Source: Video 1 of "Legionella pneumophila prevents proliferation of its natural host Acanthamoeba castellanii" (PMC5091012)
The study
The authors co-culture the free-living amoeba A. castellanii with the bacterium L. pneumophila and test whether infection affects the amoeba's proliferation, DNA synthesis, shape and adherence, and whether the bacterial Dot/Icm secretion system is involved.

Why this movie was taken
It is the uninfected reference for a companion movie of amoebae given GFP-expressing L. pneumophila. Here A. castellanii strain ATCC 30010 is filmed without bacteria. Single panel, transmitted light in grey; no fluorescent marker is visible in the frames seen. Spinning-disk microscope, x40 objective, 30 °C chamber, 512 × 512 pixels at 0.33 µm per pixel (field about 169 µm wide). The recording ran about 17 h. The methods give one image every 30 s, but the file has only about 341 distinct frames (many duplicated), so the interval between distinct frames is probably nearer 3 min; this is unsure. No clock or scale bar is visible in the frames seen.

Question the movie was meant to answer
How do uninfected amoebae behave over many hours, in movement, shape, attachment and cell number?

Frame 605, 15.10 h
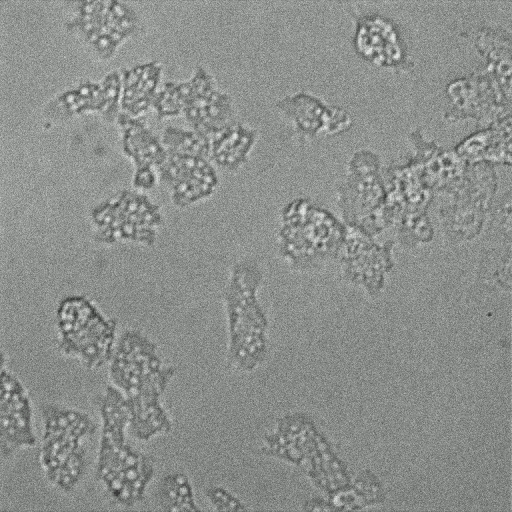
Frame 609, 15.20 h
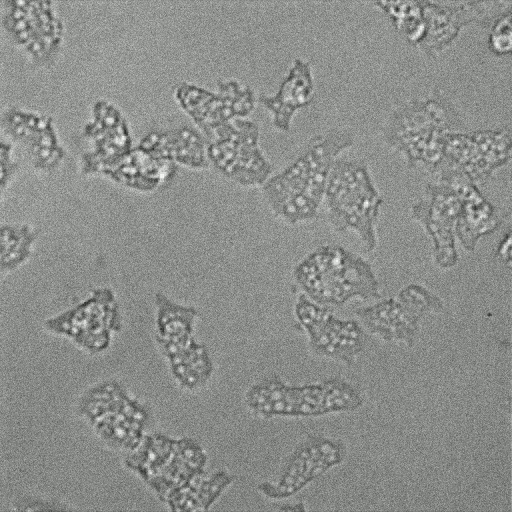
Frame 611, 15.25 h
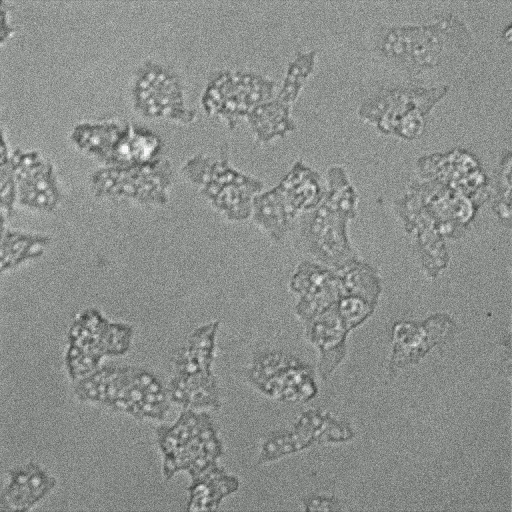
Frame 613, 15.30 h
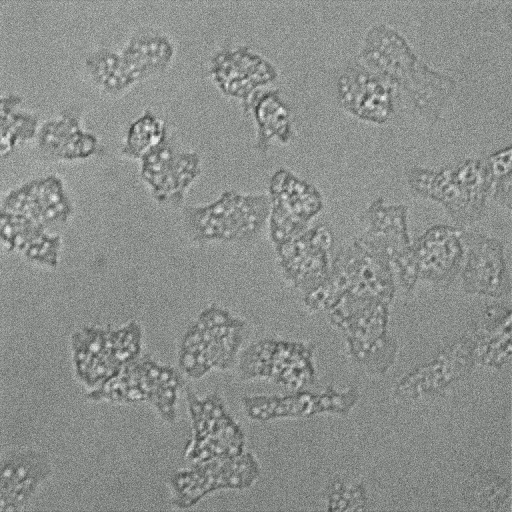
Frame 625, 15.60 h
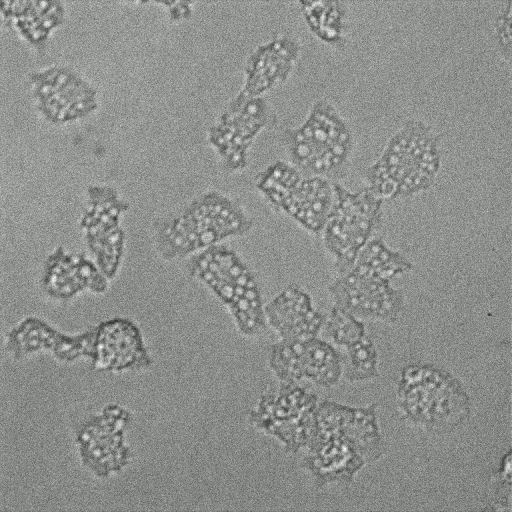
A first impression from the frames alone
The domed mother may have stayed in one small area for about 40 min before cleaving, while still changing shape actively. Seen: a thick, dark-rimmed cell lies in nearly the same part of the left side at 15.05 and 15.10 h, is triangular at 15.20 h, C-shaped at 15.25 h, compact at 15.30 h, domed at 15.60 h, and is replaced by two equal bodies by 15.75 h. If it is one cell, its net displacement is only about 20 µm in about 40 min, whereas neighbours often cover 10 µm in about 3 min. The notes describe these stages separately and do not link them. Inference: loss of net translocation may begin well before cleavage, with protrusions still forming but no front winning. This would be a longer pre-division state than the 15-20 min pause noted for the flat mother at 11.35 h. Weak point: a crowd of about six cells covered the site near 15.40 h, so identity is not secure.

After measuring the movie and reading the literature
An amoeba hardly travels before it divides
In a film of uninfected amoebae, one dividing cell stayed within about 21 µm for its last 39 minutes while still changing shape, and three other dividing cells, picked partly because they were still, also dwelt in one place first.

First, what could not be tested: there is no nuclear marker, so mitosis is not timed; no touching, non-dividing cells were tracked; and three of the four mothers were noticed partly because they were still. The image of Fig. 3 could not be displayed; only its legend was read.

Uninfected Acanthamoeba in this film are restless. Isolated cells move a median 10.3 µm per distinct frame and end about 51 µm away after six. The first reader suspected that the cell dividing near 15.70 h had hardly travelled for 40 min.

I followed this one mother back through every distinct frame, from the dumbbell at 629 to 603 and probably to 595. It remains the large dark-edged body on the left through the crowd. Over 603-629 it moved 19.6 µm net and never spanned more than 21.3 µm, though it passed from compact to triangle, C, oval and dome. All eight of its six-interval displacements fall below the smallest control, but that rests on 12 windows from seven tracks. Over four intervals the ranges overlap, because three of 28 control tracks also had a slow spell. The observation stands for this cell.

Is it tied to division? All four mothers tracked dwelt before cleaving: A within 9.4 µm for 33 min, B within 7.9 µm for 21 min, D with steps of 2.8 µm or less for 15 min after moving 5-7 µm per step. Selection inflates this. A screen that ignored division still ranked A's site first, B's third and the index site among the next longest, yet only four of its 28 sites are linked here to division. Several mothers were nearly free of neighbours, so trapping is not the main cause for them; for the index cell it may contribute.

The idea of an unusually long state is not supported. The flat mother dwelt at least 33 min, not 15-20, and the index cell's near-stop lasts about 24 min after a slow crawl that lies within the control range. Minutes rest on a 3-min interval inferred from 17 h over 340 intervals; the Methods state 30 s.

The source reports motility and division, not this stop, in the text read. The nearest paper opened, on A. castellanii time lapse, measures moving distance without aligning on cleavage in the passages read. Crawling loss around mitosis is familiar in other cells (general knowledge). What remains is a measurement on four mothers in one film; cause and onset are untested.

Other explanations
1. Trapping by crowd or contact: about 15%. For: the index cell touches neighbours in most frames from 611 to 627; many screen loci are crowds. Against: A at 441-451, B at 161-165 and D at 241-251 were nearly free yet still; neighbours leave while the index stays; crowding does not change step size (rho -0.02, p 0.63), though only in cells not touching others.
2. Ordinary long stops unrelated to division, made to look linked by selection: about 10%. For: A, B and D were partly chosen for stillness; the cell at 669-681 slowed with no division seen before the film ends; the automatic search is insensitive (missed A). Against: the division-blind screen puts A and B near the top.
3. Identity swap in the crowd: about 10%. Against: overlapping position in every frame. For: no marker, 3-min gaps.
4. A flat shape alone means stillness: unlikely; 2 of 2 flat cells with no division seen (323-339, 535-547) kept moving, by eye.
5. Wrong time base: changes the minutes, not the contrast with neighbours.

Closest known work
Nearest opened: PMC8552732 (passages): time lapse of A. castellanii with moving distance, circularity, particle number rising by division and bridges at failed divisions. Same species and method; the passages read do not align single cells on cleavage. What is left as new: displacement of four mothers before cleavage.
PMC5091012 (source, opened): same film; motility and division only.
PMC12626805 (passages opened): Acanthamoeba speed by genotype; division was not in the passages returned.
PMC11099102 (passages opened): Dictyostelium mutants 'did not round up during mitosis', implying rounding is usual; the mother's speed is not measured in the passages read.
PMC6562445 (abstract only): midwife cells and the neighbours' movement, not the mother's.
General knowledge, not tested here: many amoeboid and animal cells round up and stop crawling in mitosis. Six searches found no Acanthamoeba pre-cleavage speed; older literature outside PMC was not reachable.

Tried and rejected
Automatic search for stationary runs by mask overlap found only 675-681 and missed mother A because masks merge with neighbours; not used as evidence of rarity. A looser search gave a possible mother at top right (about 485,75; 171-187) with two small bodies at 189 on the mosaic; unverified, not counted. A refractile cell near (475,415) at 623-631 was not accepted as a division. Later picture requests were refused. The first submission said eight searches; the count is six (37 and 38 are seven search calls, of which 37 repeats the subject of 30).

